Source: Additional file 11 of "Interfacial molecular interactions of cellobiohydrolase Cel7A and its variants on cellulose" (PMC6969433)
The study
The authors use single-molecule total internal reflection fluorescence microscopy (TIRFM) to watch the cellulose-degrading enzyme Cel7A of the fungus Trichoderma reesei, and variants of it, on isolated cellulose fibrils, and measure how long single enzymes stay bound. There are no cells; this is purified enzyme on a glass surface.

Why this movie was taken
It is a close-up from the single-molecule recordings, showing one acid-treated algal (Cladophora aegagropila) cellulose fibril on hydrophobic, BSA-treated glass with WTcore, the wild-type catalytic domain without its linker and cellulose-binding module, in 50 mM sodium acetate, pH 5. Single greyscale panel: the signal is Cy5 attached to the enzyme, within about 100 nm of the glass. The cellulose itself is not shown in a separate channel; the fibril is traced by the enzymes on it. Collected at 1 frame per second, played at 10 fps; the printed clock reaches 749 s. Scale bar 2 µm. Red arrows are added by the authors.

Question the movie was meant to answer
What can be seen of the labelled enzymes and the fibril over about 12 min of enzyme treatment?

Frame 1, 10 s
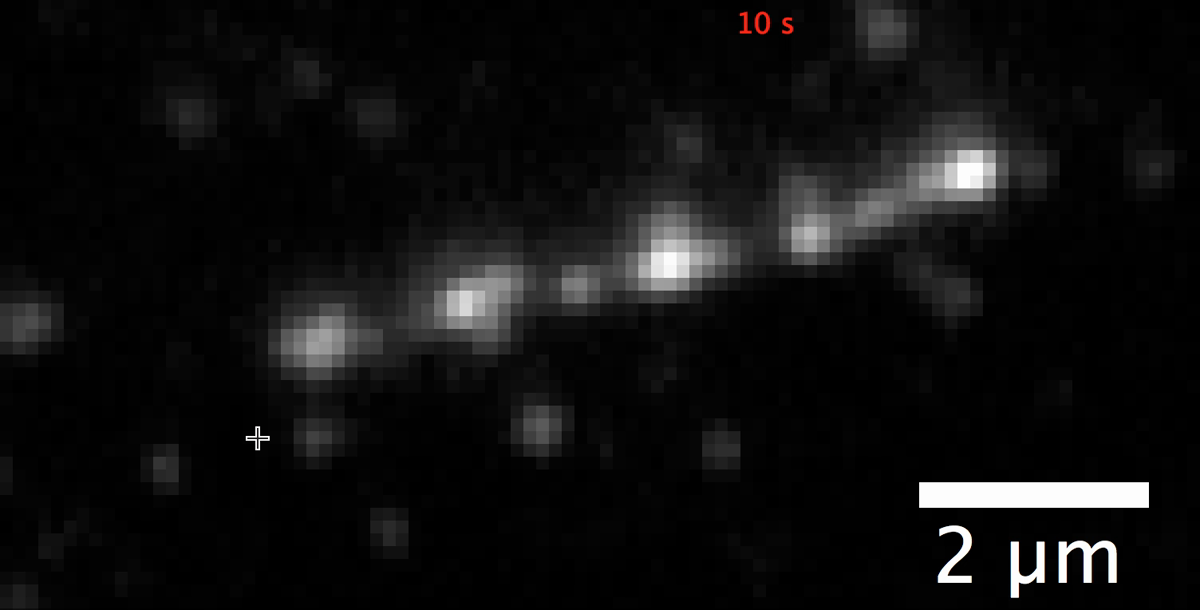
WTcore, the catalytic domain of Cel7A, is sitting along a cellulose fibril and already marks its course. Cel7A normally threads the reducing end of a single cellulose chain into a roughly 5 nm tunnel, then moves along the crystal, cutting off one cellobiose (about 1 nm) at a time. In high-speed AFM studies it advances several nanometres per second, and it stalls when other enzymes or crystal defects block it. The full enzyme also has a linker and a cellulose-binding module that help it attach. Here both are missing, so binding depends on the catalytic domain alone, and the recording probes where it binds, how long it stays and what becomes of the fibril.

At 10 s, Cy5-enzyme outlines a gently bent line about 6 µm long, with several bright clusters joined by fainter signal. The clusters outshine the isolated spots on the surrounding glass, so each probably holds several enzymes closer together than the microscope can resolve. They may mark accessible chain ends, defects or thicker fibril bundles, but the cellulose itself is unseen. The isolated spots are probably enzymes stuck nonspecifically to the BSA-treated glass. One frame cannot tell hydrolysing enzymes from bound but idle ones.

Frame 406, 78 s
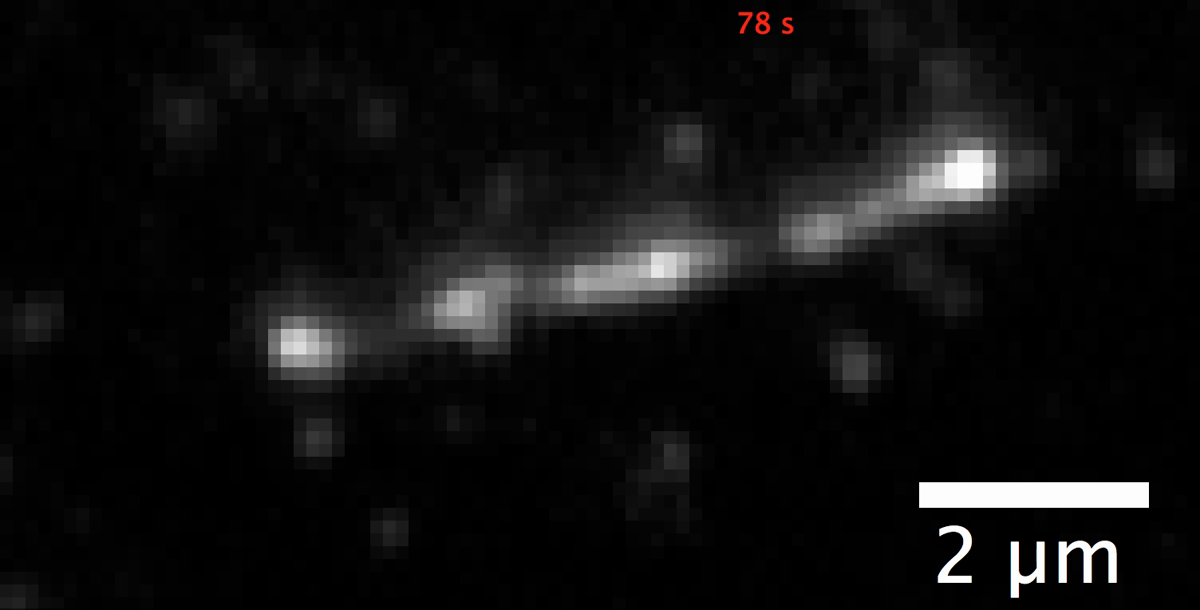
WTcore is redistributing along a fibril whose course stays intact, so the bound population is turning over. At about 23 s, enzyme signal jumps within about a second in the dim stretch between the central cluster and its small neighbour toward the left end, and by 78 s the two are nearly continuous. The central cluster dims meanwhile, through departure or Cy5 bleaching. A jump that fast is new binding (or Cy5 recovering from a dark state) rather than sliding: in other work most Cel7A binds without moving measurably, and processive runs average about 40 nm at about 3 nm/s (PMC8390518), too short to see here.

The left-end cluster shifts outward by about 0.1 µm while the right-end cluster stays put, which rules out drift of the whole field. Most of the shift comes at about 46 s, in the same moment as the cluster brightens, so an enzyme probably joined on its outer side.

On the glass, some spots vanish, while one below the fibril appears by 21 s and persists, so nonspecific binding can last nearly a minute. The fibril shows no clear shortening or break.

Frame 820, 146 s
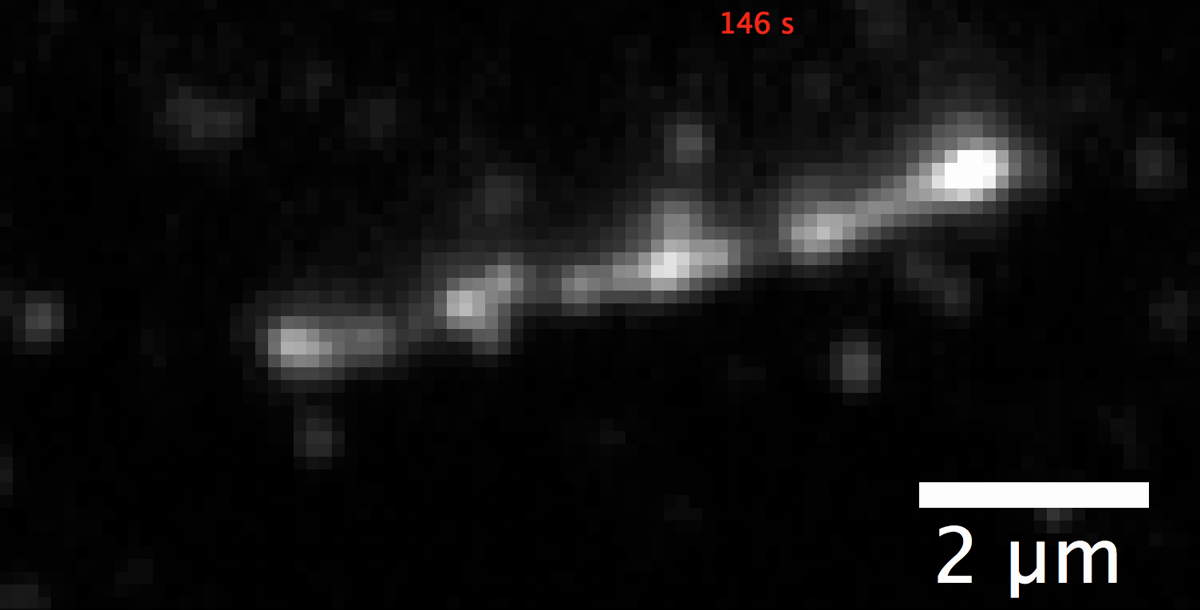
WTcore keeps exchanging on the fibril, while a few positions stay persistently occupied. Just left of the central cluster, bound signal steps up at about 113 s, stays level and steps down again by 125 s. An abrupt start and end with no travel between them means binding followed by release or Cy5 bleaching, after a visit of about 11 s. The right-end cluster strengthens, mostly after 123 s, so enzymes probably arrive there faster than they leave or bleach.

The left-end cluster holds its place and dims. From 138 s new signal appears about 0.6 µm inward of it and has strengthened by 146 s, again too suddenly for several nanometres per second. A side lobe also strengthens at the central cluster by 146 s, perhaps a frayed microfibril or an enzyme on adjacent glass.

The dim stretch right of centre persists, perhaps because it offers few binding sites. The fibril's traced course neither shortens nor breaks, though thinning would be invisible here.

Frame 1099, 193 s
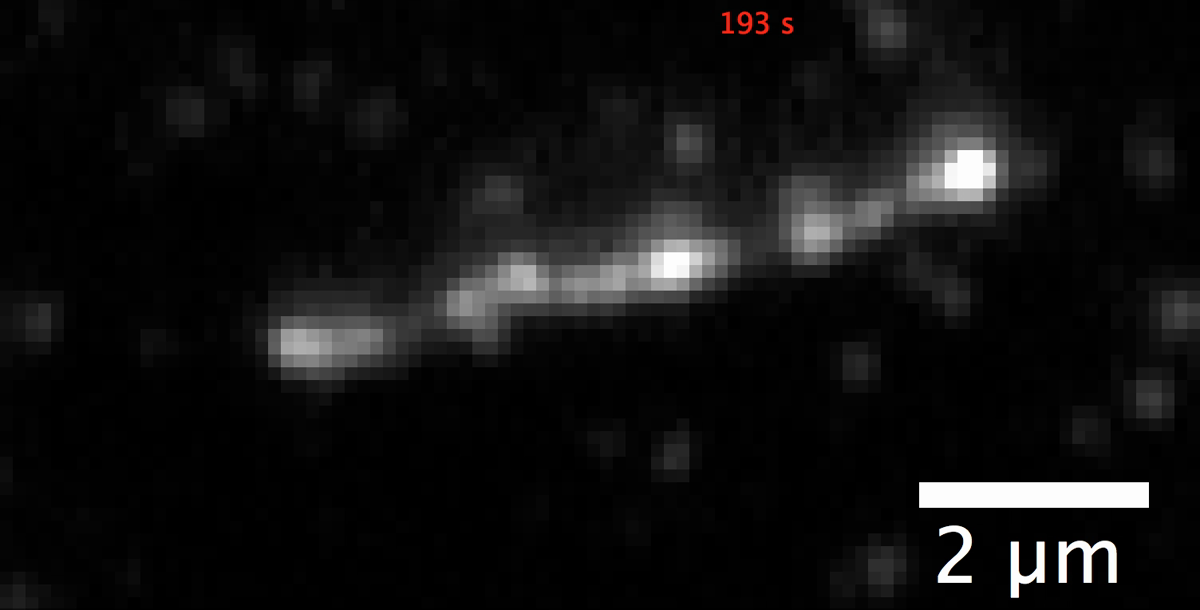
WTcore keeps exchanging at much the same places on a fibril whose course and length stay unchanged. In the cluster left of centre, the part nearer the left end dims between 154 and 162 s. Its neighbour toward the centre stays weak at 170 s, then gains signal in two jumps, near 173-178 s and again at about 193 s. Jumps of this kind, without a spot travelling between the two places, are separate arrivals (or Cy5 recoveries) and not one enzyme sliding inward.

Just left of the central cluster, signal rises again from about 189 s, once more a local gain. The central side lobe fades mostly after 186 s, so enzyme was probably lost or bleached there. The right-end cluster shrinks, reversing its earlier gain.

On the glass, the spot below the fibril's right half drops abruptly to a weaker level by 162 s and then holds, perhaps because one of several dyes bleached. Signal loss therefore cannot simply be read as unbinding.

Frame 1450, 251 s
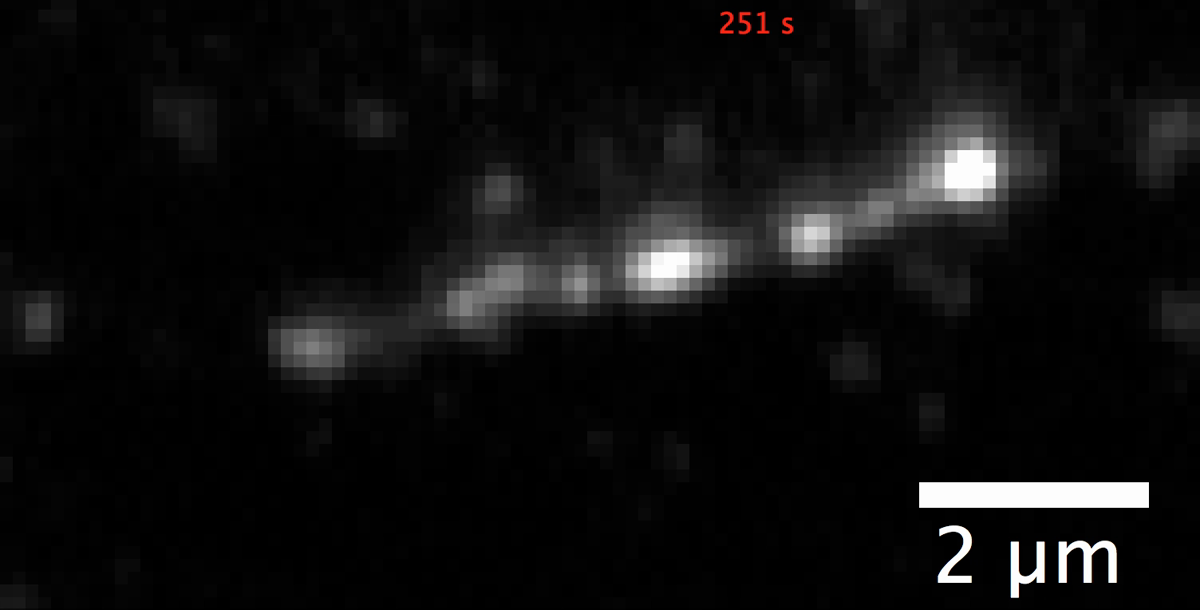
WTcore stays bound at fixed places on the fibril while enzymes come and go around them. The inner part of the cluster left of centre, brightly occupied since about 193 s, loses its extra signal in one jump at 212-213 s: a visit of about 20 s that ends without the spot moving. Signal next to the central cluster drops at 201 s, leaving a separate spot just to its left, then fills the gap again from 213 to 218 s before clearing by 221 s. The spot itself stays within about 0.1 µm to 251 s and is probably a stalled or idle enzyme, or a site refilled by successive enzymes.

The upper lobe beside the central cluster is also occupied again, from 210 to about 219 s. The core brightens and broadens toward the spot by 242 s, perhaps through new binding. The left end dims by 213 s and its inward neighbour largely disappears by 247 s, yet the end's position holds, so this is lost enzyme signal rather than evidence of shortening.

A glass spot below the central cluster flickers repeatedly and nearly vanishes by 242 s. Such recoveries fit rebinding or reversible Cy5 blinking, so dimming need not mean permanent bleaching.

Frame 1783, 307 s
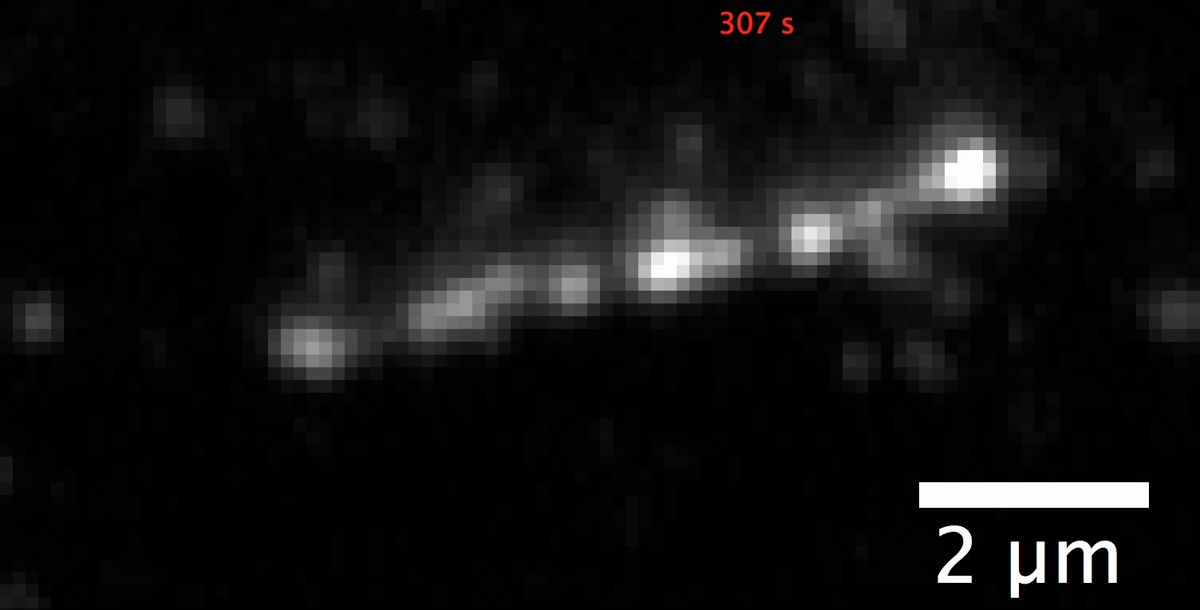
WTcore visits several places along and beside the fibril, while its long-held sites stay occupied. The inner part of the cluster left of centre flares for only about 3 s near 294 s, and the long-held site beside it had flared as briefly near 283 s. Visits this short could be failed binding attempts or Cy5 blinking.

The lobe above the central cluster returns by 298 s. Between about 302 and 307 s, enzyme also appears about 0.5 µm to that cluster's right, on the outer side of the cluster left of centre, and in a short branch below the fibril near its right end. Each appears too abruptly for several nanometres per second, so new binding (or Cy5 recovery) is likelier than sliding.

The branch points toward faint signal already present beside the fibril, and the central lobe is a reused site. Both fit neighbouring or frayed microfibrils, although enzyme on adjacent glass remains possible.

The spot left of centre still holds its place about 100 s after it first separated, which fits a stalled enzyme or a refilled site. The fibril's ends hold, so shortening is still not evident.

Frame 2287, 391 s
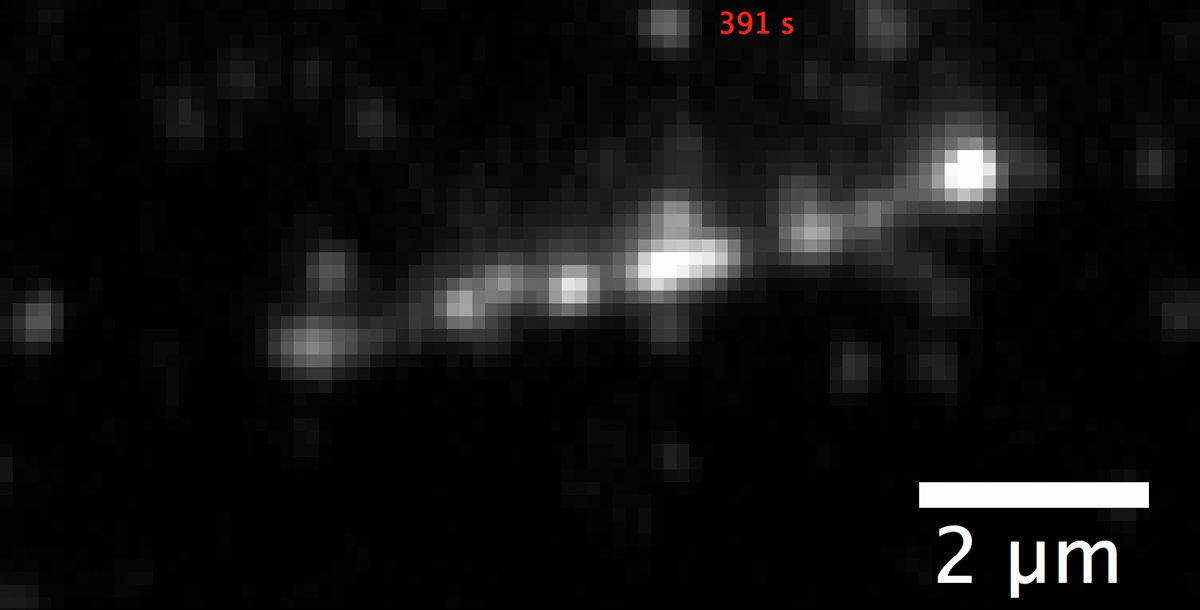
WTcore is repeatedly reoccupying particular sites, so local binding and release dominate over any visible travel. Signal just right of the central cluster fades by 310 s, partly returns, then steps up again at 374 and 391 s at the same position. The spot left of centre, still in place about 190 s after it first separated, dims and then jumps in brightness at about 388 s. This favours a site refilled by successive enzymes over one stalled molecule, although Cy5 blinking could contribute.

The branch near the right end loses its signal beside the fibril by 321 s, but from about 326 to 372 s enzyme links its outer part to spots lower down. With the junction marked again by 363 s, branch and lower spots trace one curved course, as a second microfibril would. A lobe below the central cluster is also occupied from about 360 s. However, a detached spot farther below flashes from 329 to 337 s and faintly returns by 377 s, so reuse alone does not prove that cellulose is present.

The outer part of the cluster left of centre loses its enzyme signal by 349 s, but both fibril ends hold, giving no sign of shortening.

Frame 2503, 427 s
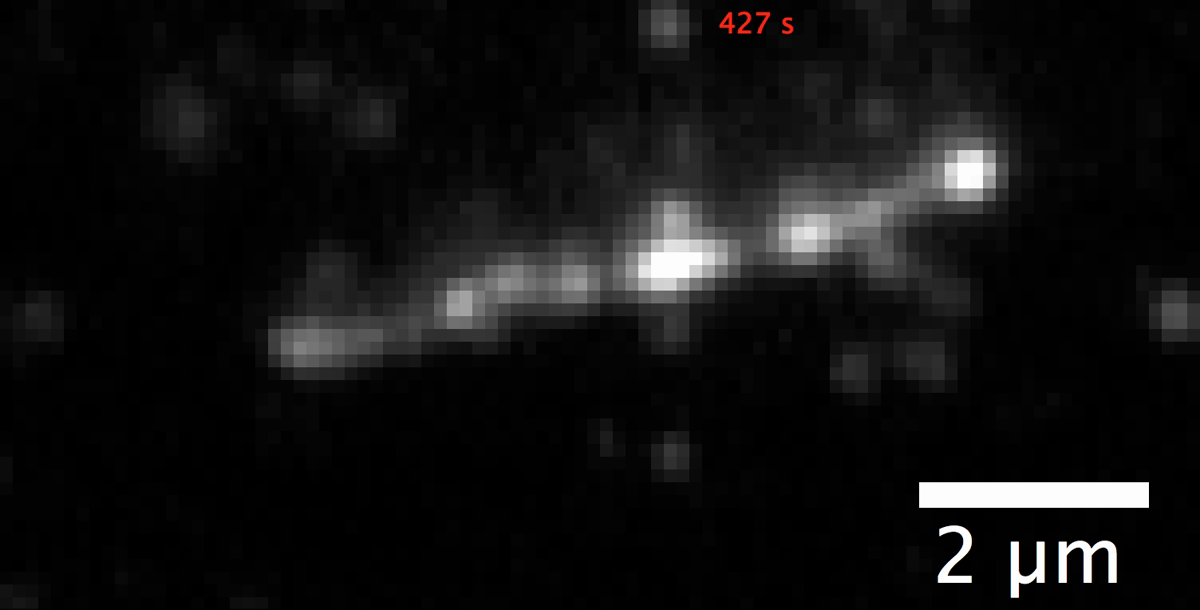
WTcore keeps turning over at reused sites and now marks the side branch more continuously. Bound signal fills the branch's junction with the main fibril by 409 s and largely remains at 427 s, extending along the course seen earlier. This fits a microfibril beside or crossing the main one, though the cellulose is still unseen.

The long-held site left of centre loses signal by 397 s but only returns to the level it had before about 388 s. An extra enzyme therefore probably visited for about 8 s on top of those already there, or one Cy5 dye lit up for that time. Enzyme just right of the central cluster stays near its earlier level, while the cluster right of centre brightens from about 409 s.

At the left end, a spot appears about 0.6 µm beyond the cluster by 409 s, weakens by 421 s and is gone by 427 s. Enzyme just inward of that end flares at 415 s and drops within 6 s. Both fit brief binding (or Cy5 blinking) better than processive travel, and the outer spot's loss is not evidence of shortening because the established end holds.

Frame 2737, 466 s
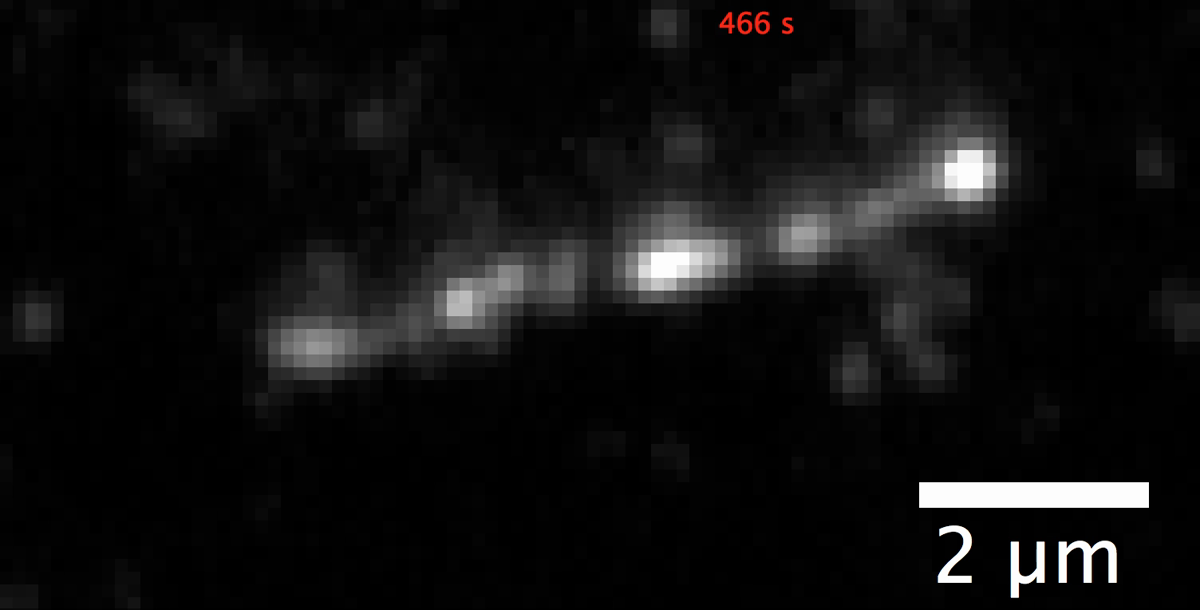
WTcore continues to turn over at fixed sites and again marks a course from the side branch to the spots below it. At 453 s, bound signal links the two, as it did for most of the time between about 326 and 372 s. The link is largely lost by 459 s, then by 466 s signal bridges the gap again, slightly closer to the main fibril's centre. The repeated link suggests that the lower spots sit on cellulose rather than bare glass, although neighbouring glass-bound enzymes remain possible.

The cluster right of centre gains signal to about 446 s, drops by 453 s and is weaker still at 466 s without moving, which again favours binding followed by release or Cy5 loss. Beside the central cluster, the upper lobe dims by 434 s and the lower one is gone by 446 s. The long-held site left of centre loses nearly half its signal within about 3 s at 460-462 s.

A faint spur appears beyond the left end by 439 s and recurs through 466 s, perhaps a frayed tip. Both fibril ends hold, so shortening is still not evident.

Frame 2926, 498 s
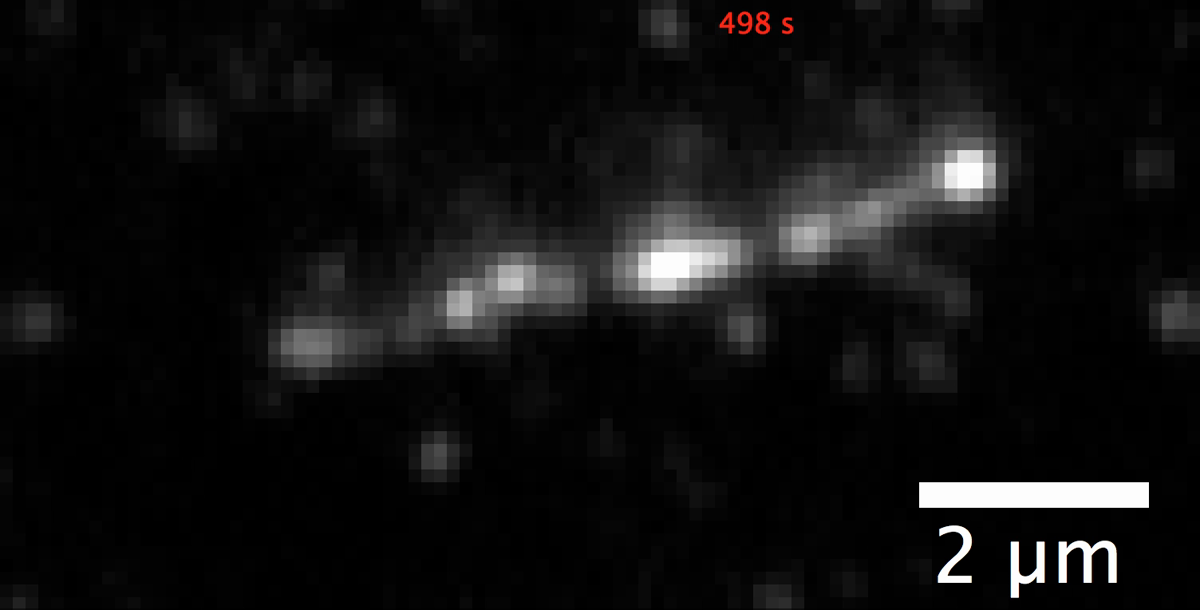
WTcore briefly occupies the stretch between the central cluster and the long-held site to its left, then leaves it or goes dark. Bound signal begins to spread across this gap by 471 s and nearly bridges it at 477 s. The gap reopens by 482 s. At several nanometres per second, an enzyme would cover only tens of nanometres in that time, so short-lived binding (or Cy5 blinking) explains this better than sliding. The cellulose there is therefore probably continuous but holds enzyme only briefly, perhaps because it offers few productive chain ends.

The inner part of the cluster left of centre gains signal by 477 s and keeps it without travelling, so enzyme has probably accumulated at a fixed site.

The side branch stays marked near the main fibril, but its link to the lower spots is gone by 471 s and does not return, which weakens the case for an extension there. New isolated spots appear below the fibril at 493 and 498 s, probably enzyme landing on glass. Both fibril ends hold.

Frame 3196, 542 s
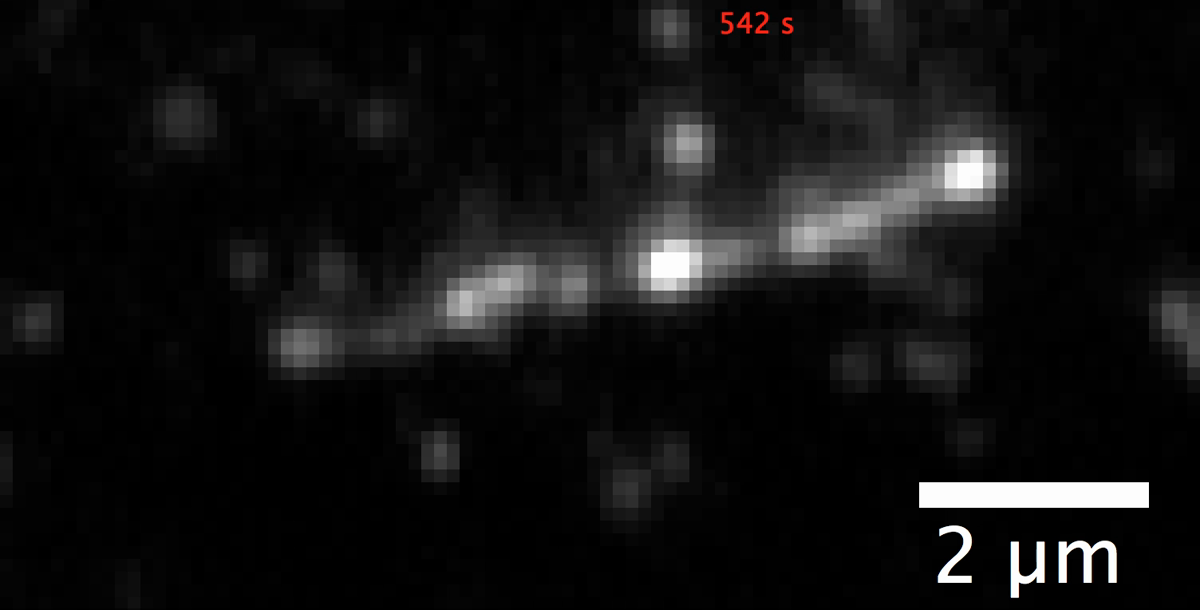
WTcore loses signal beside the central cluster while accumulating at other fixed sites, so exchange still dominates over visible travel. Bound signal just right of the cluster's core narrows by 513 s, flares at 522 s, then drops by 525 s and stays low. The core itself remains bright. The drop fits release or Cy5 bleaching better than sliding.

The left end flares at about 517, 533 and 538 s, sometimes for barely a second, and each time falls back at the same place. Repeats this short fit Cy5 blinking or brief binding at the end, not travel.

The cluster right of centre strengthens by 519 s, and by 542 s enzyme signal runs more evenly from it toward the right end, probably through new binding. The long-held site left of centre regains signal by 535 s, again favouring refilling over one stalled molecule.

About 1 µm above the central cluster, a faint site brightens at 527 s and again by 536 s without moving. Several enzymes probably joined it, on glass or unseen cellulose. One glass spot below the fibril vanishes by 505 s, whereas another lasts all 44 s, so long residence alone does not prove cellulose binding. Both fibril ends hold.

